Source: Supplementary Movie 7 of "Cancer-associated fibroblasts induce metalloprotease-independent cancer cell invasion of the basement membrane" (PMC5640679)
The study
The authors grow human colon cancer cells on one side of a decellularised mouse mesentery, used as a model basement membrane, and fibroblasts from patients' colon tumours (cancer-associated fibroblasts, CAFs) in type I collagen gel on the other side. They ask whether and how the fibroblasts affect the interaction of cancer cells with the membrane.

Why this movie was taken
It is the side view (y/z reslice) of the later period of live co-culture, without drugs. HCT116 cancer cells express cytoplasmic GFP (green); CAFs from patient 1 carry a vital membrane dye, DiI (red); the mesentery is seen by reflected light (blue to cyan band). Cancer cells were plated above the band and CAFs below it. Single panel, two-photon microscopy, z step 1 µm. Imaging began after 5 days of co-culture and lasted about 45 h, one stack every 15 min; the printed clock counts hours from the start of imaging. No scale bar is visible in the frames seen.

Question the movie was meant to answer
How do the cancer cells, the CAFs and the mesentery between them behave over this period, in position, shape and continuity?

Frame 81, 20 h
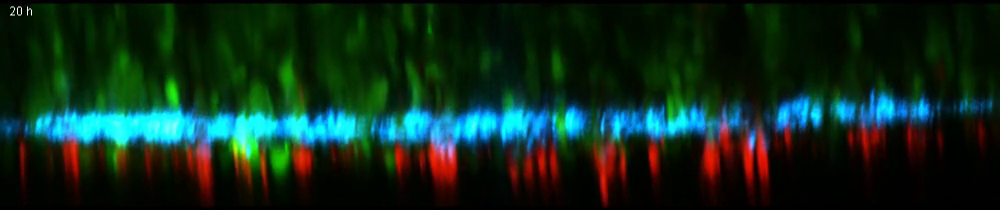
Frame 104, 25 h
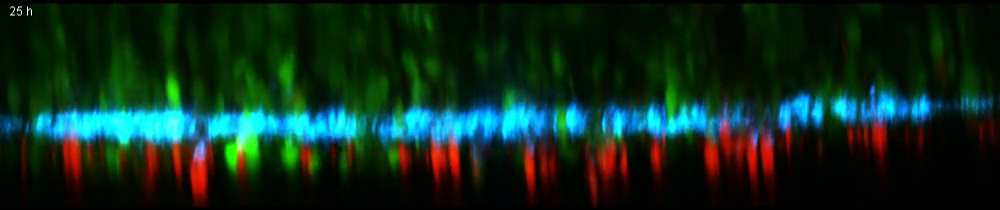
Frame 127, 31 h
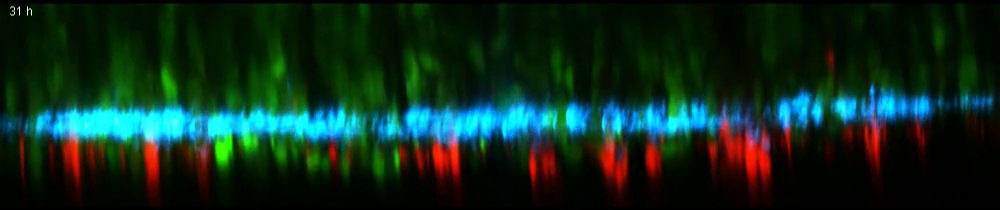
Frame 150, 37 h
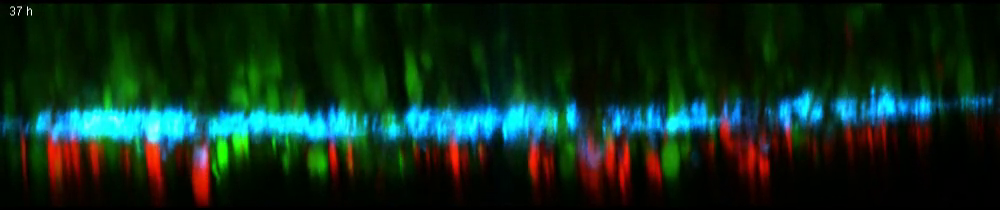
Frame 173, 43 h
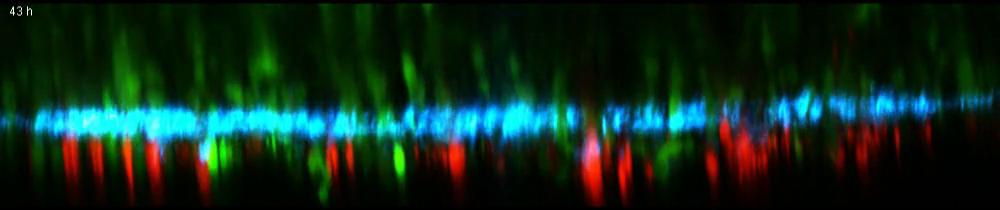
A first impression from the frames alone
The same membrane spot is pulled, recovers, and is pulled again, with a dim pit left between the two episodes. Seen: a capped CAF dims the band from 19-20 h to about 28 h. CAF and cap fade by 31-33 h while reflection returns, but a small dark pit remains at the centre (frames 127-138). A new cap and CAF body then appear at essentially the same place and the stretch dims again by 36-37 h. Inference: the first pull may leave a softened or perforated spot, or residual adhesive strands, to which the same or another CAF returns. Repeated loading of one weak point would be a fatigue-like route to membrane failure, different from a single tear or uniform digestion.

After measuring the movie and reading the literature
One membrane spot dims repeatedly above a fibroblast
In one side view of a cultured tissue membrane, one spot about 10 µm wide thinned or dimmed three times as a tumour fibroblast bulged beneath it and largely brightened between times, but nothing measured shows that the first tug weakened the spot or attracted the next.

What was not settled comes first. The claim that one pull weakens a spot and invites the next needs three tests: finding the cell outside this slice, excess recurrence at old sites, and local stiffness. The first failed, because the slice could not be matched to the x/y movie. The second went against it. The third cannot be done from a movie.

The observation itself holds, at one site in one slice. From about 19-20 h a CAF beneath x≈200 enlarges, a reflective cap appears on it, and the band above dims to about half. By 31-33 h the red body and cap are nearly gone and the band has brightened. A cap returns within 2-3 pixels and the band dims again, peaking at frames 150-153; after frame 165 there is a third rise with little dimming. The slice itself is stable.

Only one of the two completed releases is clearly a recoil: in the second the cap climbs about 6 pixels as the band refills, while in the first it fades at constant depth. CAFs lie largely across this slice and move mainly along that direction, so the first release may partly be a cell leaving view. Whether the same CAF pulled each time is unknown.

The dim pit between pulls is real but ambiguous. In the green channel of the band the spot had already faded from 0.93 to 0.77 before pull 1, and was 0.70 between pulls, suggesting that much of it came earlier. Blue reflection disagrees: it was flat before pull 1 and returned only to about 195-200 from 230. Blue is partly saturated and green carries GFP, so neither settles it. GFP just above the band also dims with the pulls (r=-0.65), so the bulky cell probably casts some shadow; yet another bright CAF does not dim the band, and displaced caps cannot be shadow.

Across the movie, 9 same-site pairs among 31 detected events exceed uniform placement (4.7) but not placement where CAFs already sit (7.8, p=0.37); other thresholds agree (p=0.30, 0.85). The test is weak.

The paper already reports transient gaps and CAFs stretching possibly pre-existing ones. Its Fig. 5a marks one gap at 22 and 36 h elsewhere in apparently this movie, and Supplementary Fig. 8 shows no marked repeat. Staged pore widening by cancer-cell protrusions is known. What remains is a small addition: one spot with three rises and at least one recoil. Fatigue is unsupported, though not excluded.

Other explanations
1. Cell sliding out of the slice, accounting for some of the first 'release' (about 50%, compatible with the above). For: cap fades at constant depth; residual faint cap and body; CAFs lie about 23° off x (coherence 0.8) and shift more in x than y (0.68 vs 0.30 px per 2 h). Against: lower pole of the body disappears before the upper, so the cell also shortened. Needed test, registration to the x/y movie, failed. 
2. Partial optical shadow from the bulky CAF (about 25% as a material contributor; under 10% as whole cause). For: GFP just above the band (rows 95-112) falls and recovers with the pulls, r=-0.65 with red (ratio 0.60, then 1.05, then 0.72, then 1.01); higher rows r=-0.33 to -0.35. At x≈450 red and band also anticorrelate (r=-0.67), though a cap is present there too. Other sites with very bright red also dimmed (x≈576-599, 0.54, itself a pull site). Against: a bright CAF at x≈155 does not dim the band (r=0.12; 1.04-1.11; 4 samples at 1.05), and caps are displaced reflective material. 
3. Pull 1 softens or perforates the spot and so attracts pull 2 (about 12%). For: incomplete blue recovery, deeper second cap. Against: recurrence not above CAF-weighted chance; the third rise dims the band less. No stiffness data. 
4. Slice jump, repeated frames or splicing (under 5%): checks. A global brightness fall near frames 70-75 is handled by ratios, imperfectly because of saturation. 
5. Cancer cell in the pit: GFP sits beside it and could inflate late green ratios.

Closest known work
Nearest: PMC5640679, the source (opened): same transient CAF-pulled gaps, one gap marked at two times; left as new is only that one spot showed three rises with at least one recoil. PMC6175826 (opened, passages): cancer-cell oscillatory protrusions 'widen pores in stages' in plastic gels; differs in cell, matrix and in lasting opening. PMC9498339 (opened, passages): cancer-spheroid basement-membrane perforations expand with time; no fibroblast pulling or reversible repeat. PMC10618488 (abstract only): CAF capsule compresses cancer cells. Six searches, titles and abstracts only, gave no report of fibroblasts re-pulling one basement-membrane spot.

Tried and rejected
Registration of the slice to Movie 6 failed: best correlation 0.43 vs 0.41 at an unrelated position. Movie 3 could not show the cap. Block-motion script crashed in a check and was redone in a check. Recurrence tested at three thresholds against two nulls; two of three near or below p=0.05 against uniform, none against CAF-weighted. Slice drift rejected; shadow rejected only as the whole cause, not as a contributor.

